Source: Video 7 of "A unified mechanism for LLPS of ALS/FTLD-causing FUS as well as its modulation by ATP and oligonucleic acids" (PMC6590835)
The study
The authors work in vitro with purified, tag-free recombinant FUS, a 526-residue RNA-binding protein linked to ALS and frontotemporal dementia, and with pieces of it. They use NMR and differential interference contrast (DIC) microscopy to study liquid-liquid phase separation, in which protein gathers into liquid droplets, and to test how ATP, RNA and single-stranded DNA affect it.

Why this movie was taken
It is one of a set filming full-length FUS alone or with a nucleic acid at different molar ratios. Here FUS is mixed with T24, a 24-base single-stranded DNA made only of T, at 1:5 (FUS:T24). FUS is at 20 µM in 5 mM sodium phosphate, pH 6.0, with 1 mM MgCl2, at 25 °C; ZnCl2 was also added to full-length FUS samples. There are no cells and no fluorescent label: grey-level relief is DIC contrast. Single panel, with black side borders. Frame interval, duration and scale are not given, and no clock or scale bar is visible in the frames supplied.

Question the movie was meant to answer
At this ratio of T24 to FUS, are droplets present, and if so, how many and how large are they?

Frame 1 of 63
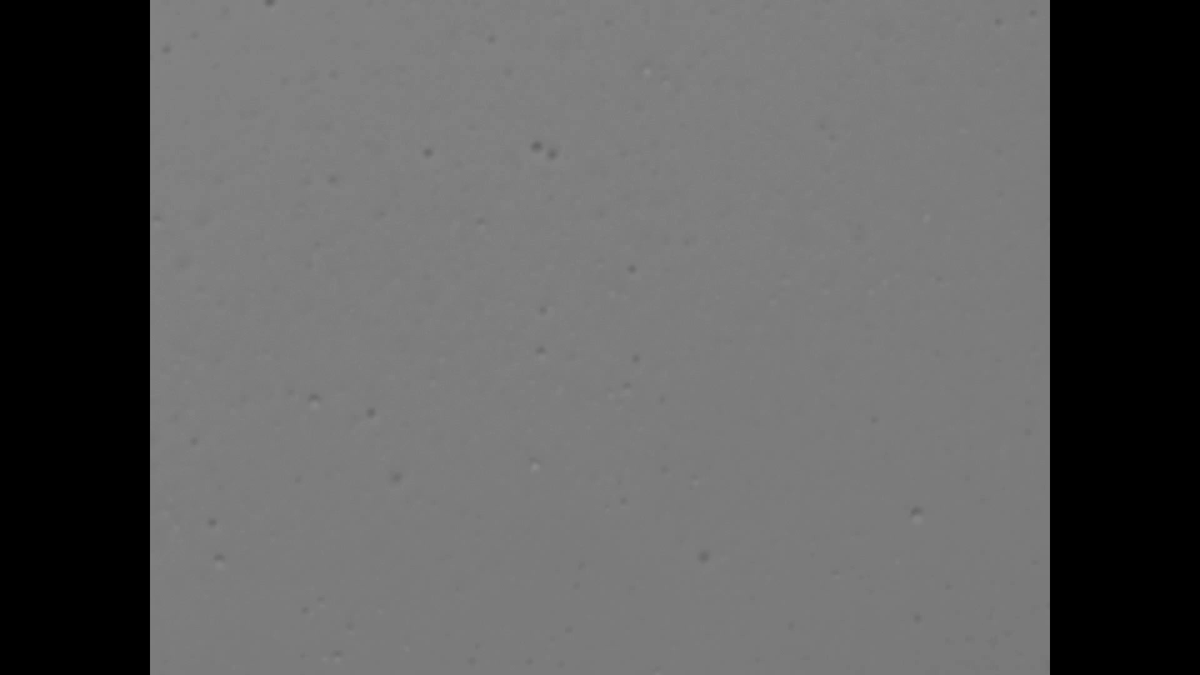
FUS is a mostly disordered RNA-binding protein. Its tyrosine-rich prion-like N-terminus can attract arginines in its RGG regions, while the folded RRM and zinc finger (hence the ZnCl2) add nucleic-acid contacts. In other work, many such weak contacts condense FUS into liquid droplets. T24 brings a flexible chain of phosphates and bases that can bind several arginine-rich sites at once. A little nucleic acid can therefore bridge FUS molecules and promote condensation, whereas an excess can occupy those sites, shift the charge balance and dissolve the droplets. With 20 µM FUS and about 100 µM T24, this movie tests where a fivefold excess of strands falls between those outcomes.

In this frame the mixture is mostly one continuous phase holding a sparse population of small, round bodies, probably FUS-rich droplets. A few dozen are distinct, with fainter ones between them, and some show the paired dark and bright edges that DIC gives a refractile sphere. Others are only dark or blurred, probably because they float at other depths. Two lie close together but remain separate. Condensation therefore looks limited, but one frame cannot show whether droplets are forming, dissolving or stable, nor exclude some particles being debris.

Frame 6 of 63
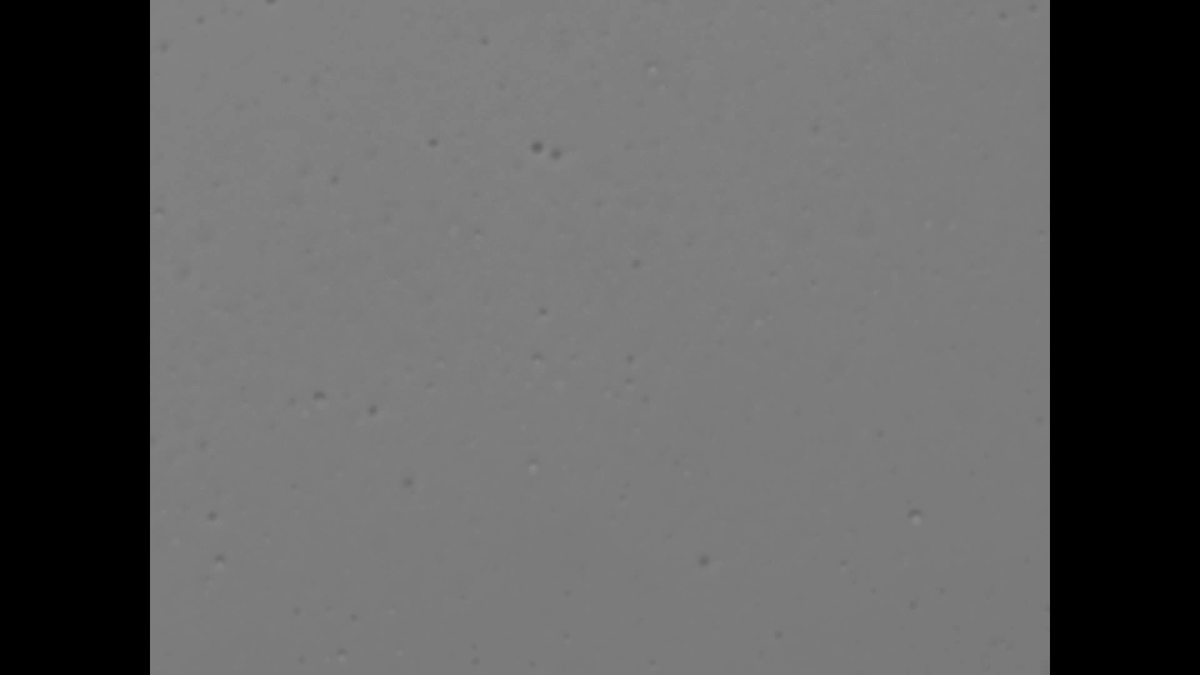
The droplet population holds steady over this interval, with the suspended bodies diffusing rather than visibly growing, dissolving or fusing. The distinct ones can be followed throughout, each shifting slightly in its own direction, some up, some down and some barely at all. That lack of a shared direction fits Brownian motion rather than bulk flow. A few trade paired dark and bright edges for a mostly dark spot, or the reverse, as expected if they drift through the focal plane, so this is not evidence of a size change. The fainter bodies come and go too much to count reliably.

The close pair stays separate and ends slightly farther apart, so the two are not stuck together. With so few droplets, encounters should be rare. T24 coating their surfaces with negative charge might also discourage contact, but that is a guess. The mobility argues against particles fixed to the glass, though it cannot prove that each body is liquid FUS.

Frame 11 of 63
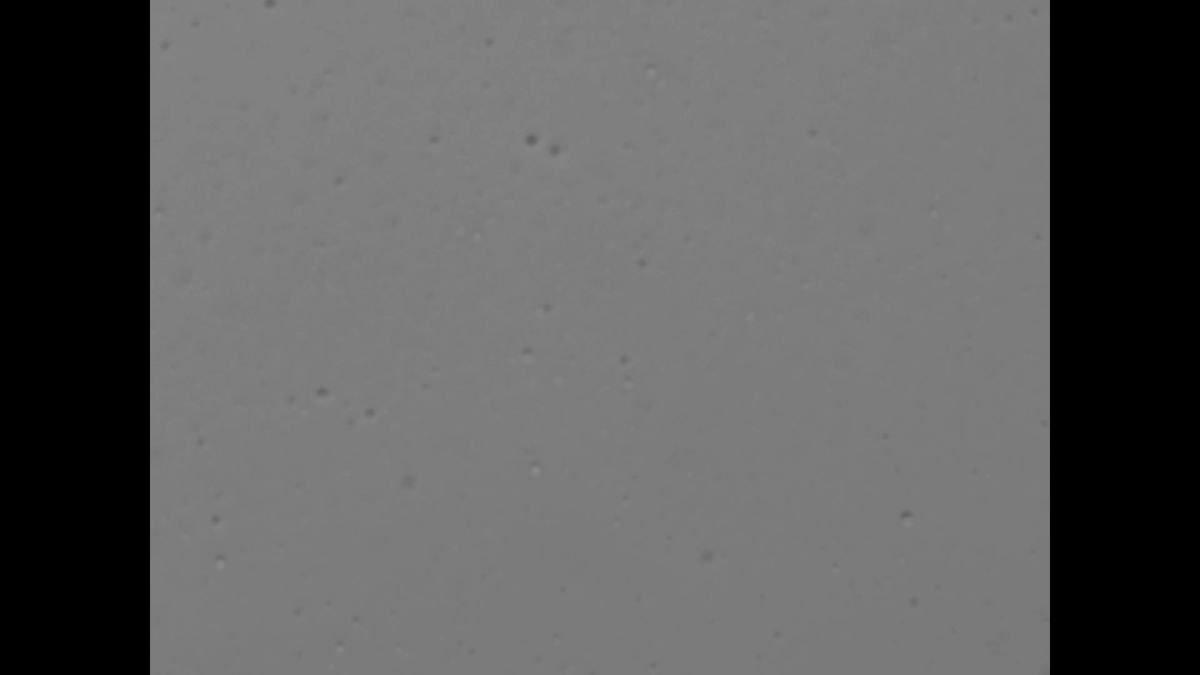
The FUS–T24 mixture keeps its sparse droplet population without visible net condensation or dissolution. The distinct bodies persist and none clearly grows or shrinks. Two in the lower half spread into fainter blurs, while another near the centre becomes a more compact dark spot. Such opposite changes fit bodies moving through focus better than a shared gain or loss of protein.

The close pair separates further, mainly because one member drifts away, which strengthens the view that they are independent bodies. Other neighbours also wander in differing directions, and no fusion occurs, so the droplets' fluidity remains untested.

Probably, the excess T24 occupies many of the arginine-rich sites on FUS, leaving few strands bridging several proteins and little material to feed droplet growth. The stability could reflect a near balance between droplets and surrounding solution, but exchange too slow to see here would look the same.

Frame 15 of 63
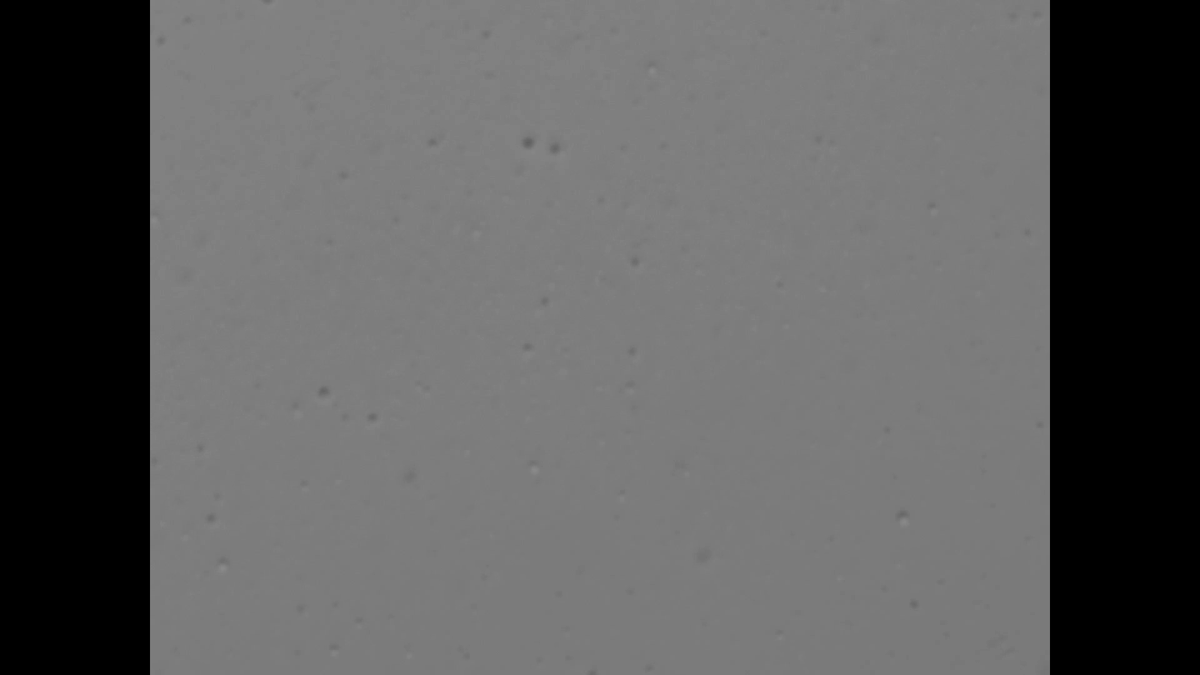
The FUS–T24 droplets remain suspended and sparse, with no visible gain or loss of condensed material, and two of them now make the closest approach so far. Left of centre, two small faint bodies that stood about two body-widths apart come within roughly one width at frame 12 and stay there, still distinguishable. They may be near contact, or only superimposed at different depths.

The same distinct bodies persist, except that one at the upper border is drifting out of view. One lower body blurs further while another at the lower right shows clearer paired edges, again fitting movement through focus.

The upper pair moves slightly apart and then part of the way back, without touching, which is no larger than random jitter. The weaker-contrast bodies, probably the smaller ones, tend to wander farther, as expected if viscous drag limits diffusion. Two small ones hardly move, but among dozens of random walkers a few should end near where they began, so this does not show attachment to the glass. Small bodies are not visibly feeding larger ones by ripening.

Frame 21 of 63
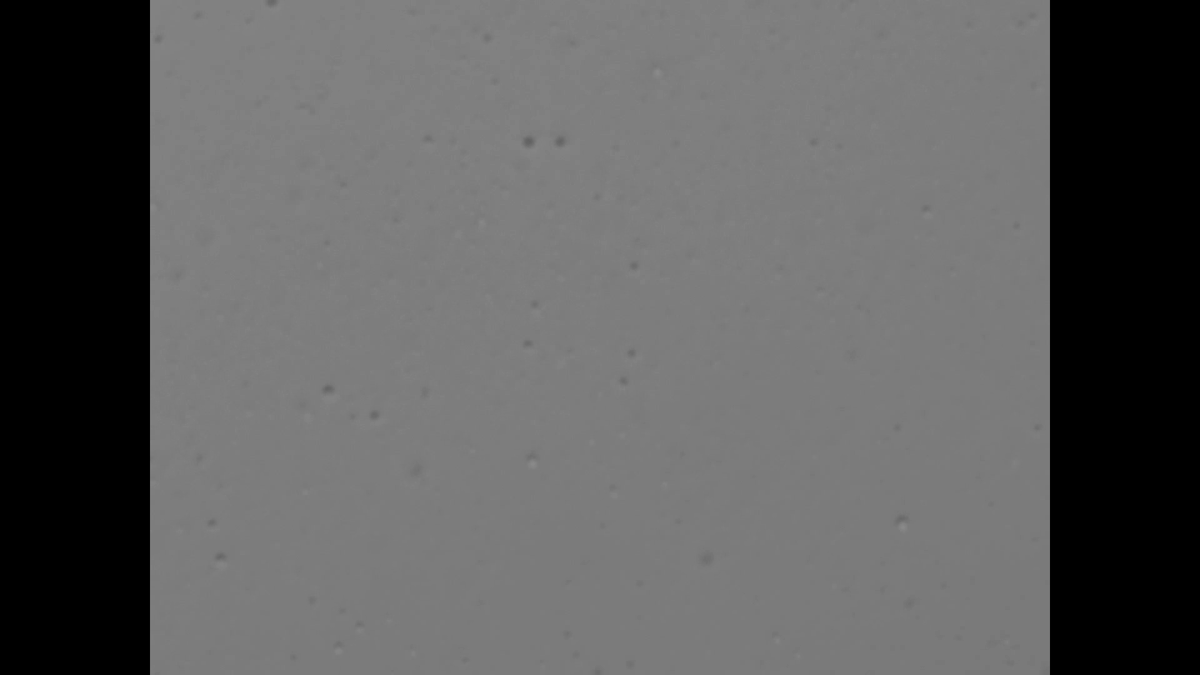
The FUS–T24 droplets still neither grow nor dissolve, but two small ones left of centre now overlap in the image. They stay within about one body-width of each other and by frames 20–21 form a single dark, elongated shape. This is the first encounter that could test coalescence: fusing liquid droplets would round up into one and stay so, whereas droplets passing at different depths, or touching without fusing, could part again. The shape alone cannot yet decide.

Elsewhere, a small body below the centre changes from faint to compact and dark, while one at the lower right fades. With no common trend, exchange through the focal plane explains this better than condensation or dissolution. The body at the upper border, which I described as drifting out of view, has moved slightly back in, so that was just part of its random wandering.

The upper pair separates a little further in small steps, as independent diffusion would do by chance. This is not evidence of repulsion, but it argues against a tether between them, such as shared T24 strands. Probably most FUS stays dissolved with T24 bound. The remaining droplets could be close to equilibrium or simply slow to lose protein.

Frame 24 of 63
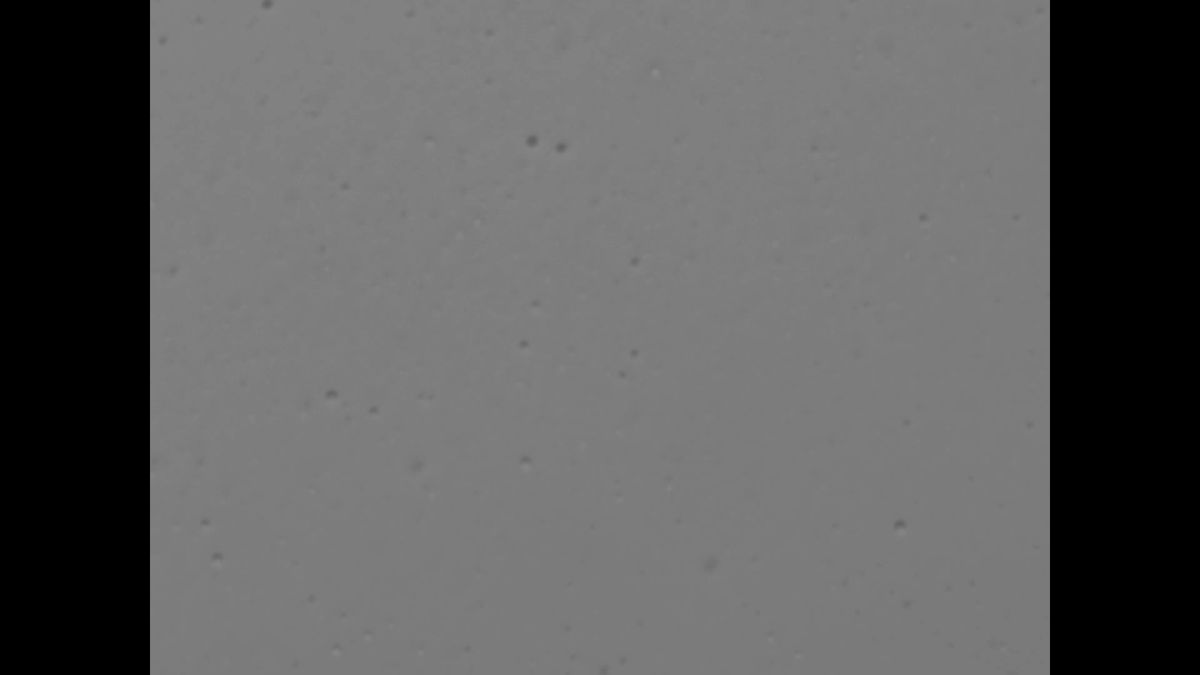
Two FUS–T24 droplets left of centre come apart after overlapping, without lasting fusion. Their joined image is one round dark spot at frame 22, stretches by frame 23 and is two distinct spots about one body-width apart at frame 24. Because they were already two bodies before the overlap, this is a passing encounter and not fission of one droplet. They stayed close for about a dozen frames, which free diffusion would allow only occasionally, so brief weak adhesion is possible. Because the view is a projection, they may instead have crossed at different depths.

In the upper pair, the gap narrows and then partly reopens without contact, while the smaller member slips sideways so that the pair turns. This reversal of their earlier separation is what independent Brownian steps would produce, and it shows neither sustained attraction nor repulsion. The two small bodies near the centre end slightly closer but also remain separate.

The distinct bodies keep similar sizes, so any exchange of FUS with solution is either balanced or too slow to see. That remains compatible with excess T24 limiting the bridging between FUS molecules, but does not test it.

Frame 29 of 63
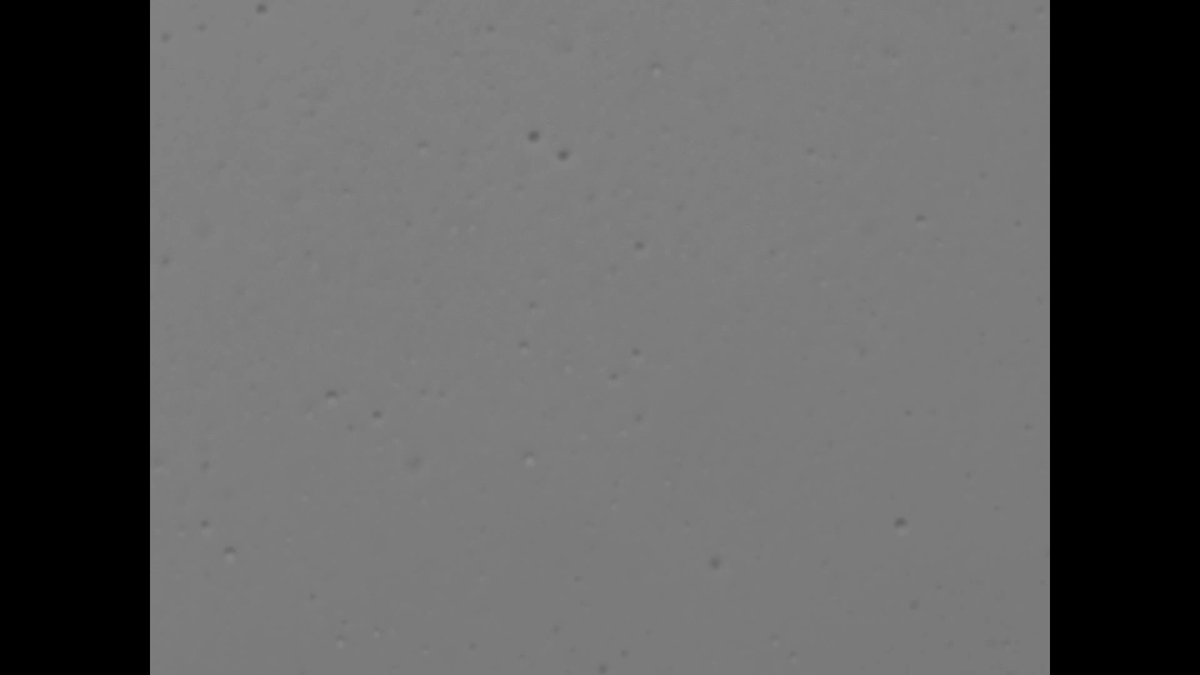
The FUS–T24 droplets continue to diffuse independently, with no lasting fusion and no net gain or loss of condensed material. The two faint bodies left of centre, whose images had overlapped, go on parting until their gap is about twice that at frame 24. Whatever brought them close did not hold them, so either they passed at different depths or any contact between them was weak and failed to merge them.

The upper pair first closes slightly, then opens wider than before while continuing to turn. The two small bodies near the centre also separate, while the body above them wanders upward. These near approaches end apart, as chance steps would allow, so they do not reveal whether the droplets would merge on firm contact.

One blurred lower body becomes compact and dark as a small one below the upper pair's left side fades, again fitting movement through focus. FUS therefore remains only sparsely condensed, probably because excess T24 occupies its binding sites.

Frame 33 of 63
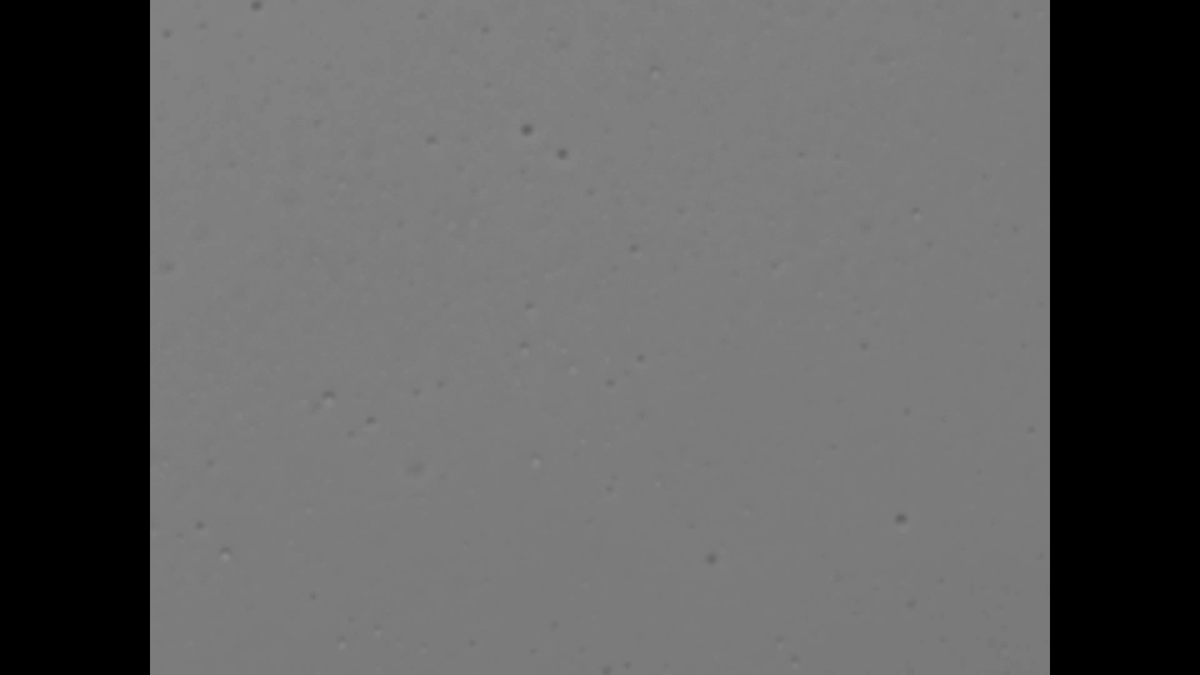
The FUS–T24 droplets go on wandering without visibly fusing, growing or dissolving. Three sets of close neighbours now end farther apart: the upper pair, mostly because its left member moves away, the two small bodies near the centre, and the two faint bodies left of centre that had earlier overlapped. Independent random walkers tend to spread apart with time, so no repulsion is needed, and none of these encounters led to lasting adhesion.

Across the field about as many distinct droplets shift leftward as rightward, with no mean displacement beyond chance, so diffusion and not flow carries them. One faint dark spot near the lower right corner has not moved at all; it also appears in the same place in the companion movie at 1:1, so it is a mark in the light path and not a droplet held on the glass.

A body at mid-right sharpens, as a focus change would produce. Excess T24 probably still limits FUS condensation, but unchanged droplets cannot distinguish equilibrium from slow exchange.

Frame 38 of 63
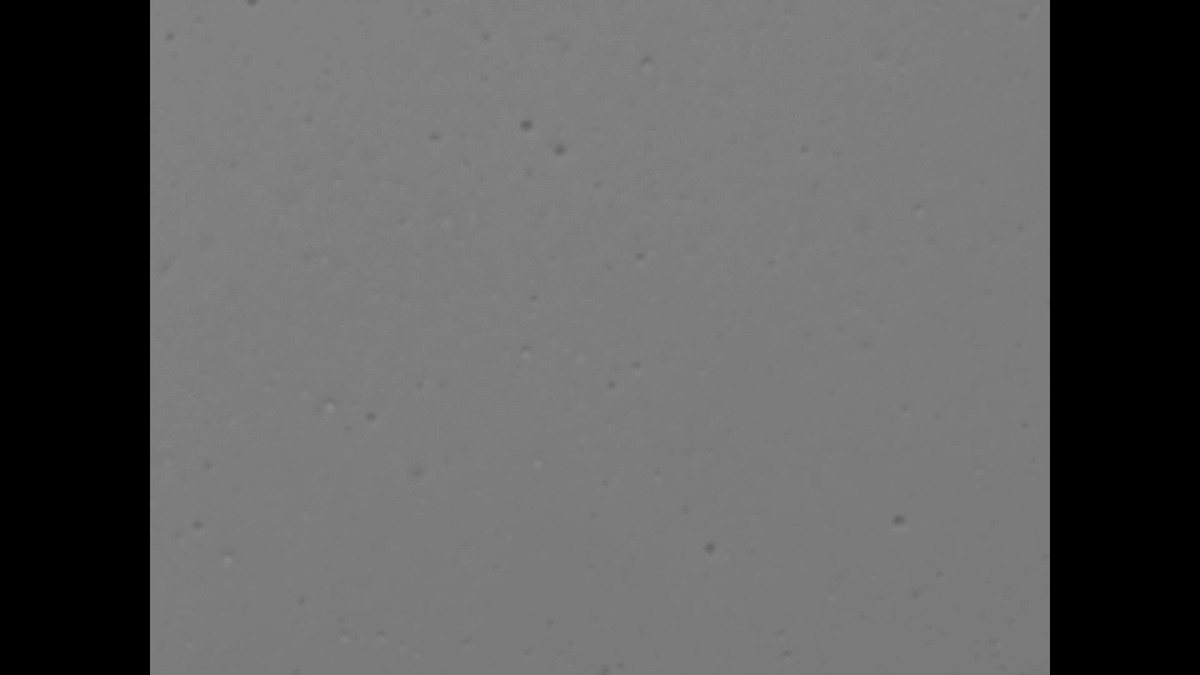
The FUS–T24 droplets remain dispersed and keep diffusing, with no visible fusion, growth or dissolution. Leftward and rightward shifts are again about equally common, and close neighbours move in opposite directions. The droplets do end slightly higher on average, but by so little that chance or a small movement of the sample could explain it.

The upper pair shifts upward together with little net change in its gap. The two small bodies near the centre move closer again, reversing their recent separation without touching. The two faint spots left of centre stop spreading apart, though one fades. These reversals fit independent diffusion without steady repulsion or adhesion.

A blurred lower body sharpens slightly while one near the lower left weakens, again more consistent with movement through focus than protein transfer. Condensation of FUS therefore stays limited, probably because excess T24 keeps most of its binding sites occupied, but these unchanged droplets do not test that mechanism.

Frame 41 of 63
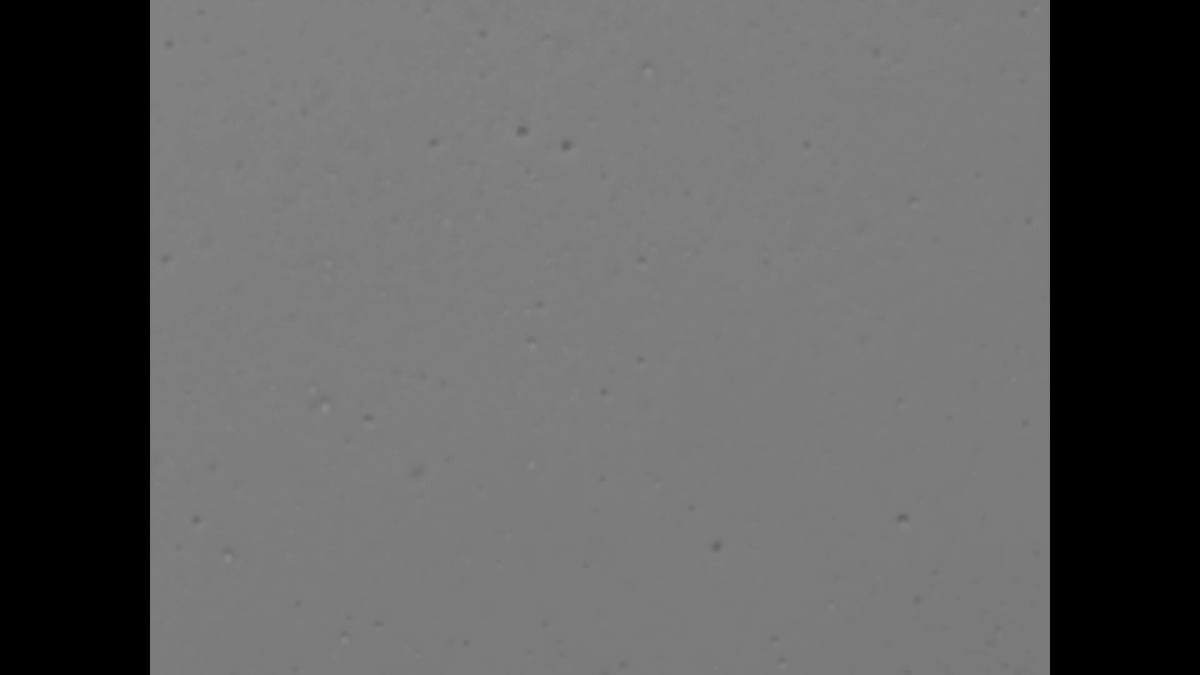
The FUS–T24 droplets keep diffusing independently, and the condensed material neither grows nor dissolves visibly. The upper pair moves apart and turns toward horizontal as its members step in opposite directions. The two small bodies near the centre separate by about half their earlier gap, undoing their last approach. Meanwhile two other bodies left of centre draw closer without touching. Some neighbours approach while others part, so no common attraction or repulsion is needed, and coalescence remains untested.

The droplet that hovered at the upper border now leaves the view, a loss from the field rather than dissolution. A blur near the upper right sharpens into a small dark spot, probably rising or sinking into focus rather than newly nucleating.

The droplets that stay in focus keep their sizes, so ripening, if present, is too slow to see. Excess T24 probably still holds most FUS in solution, but persistence alone cannot show that.

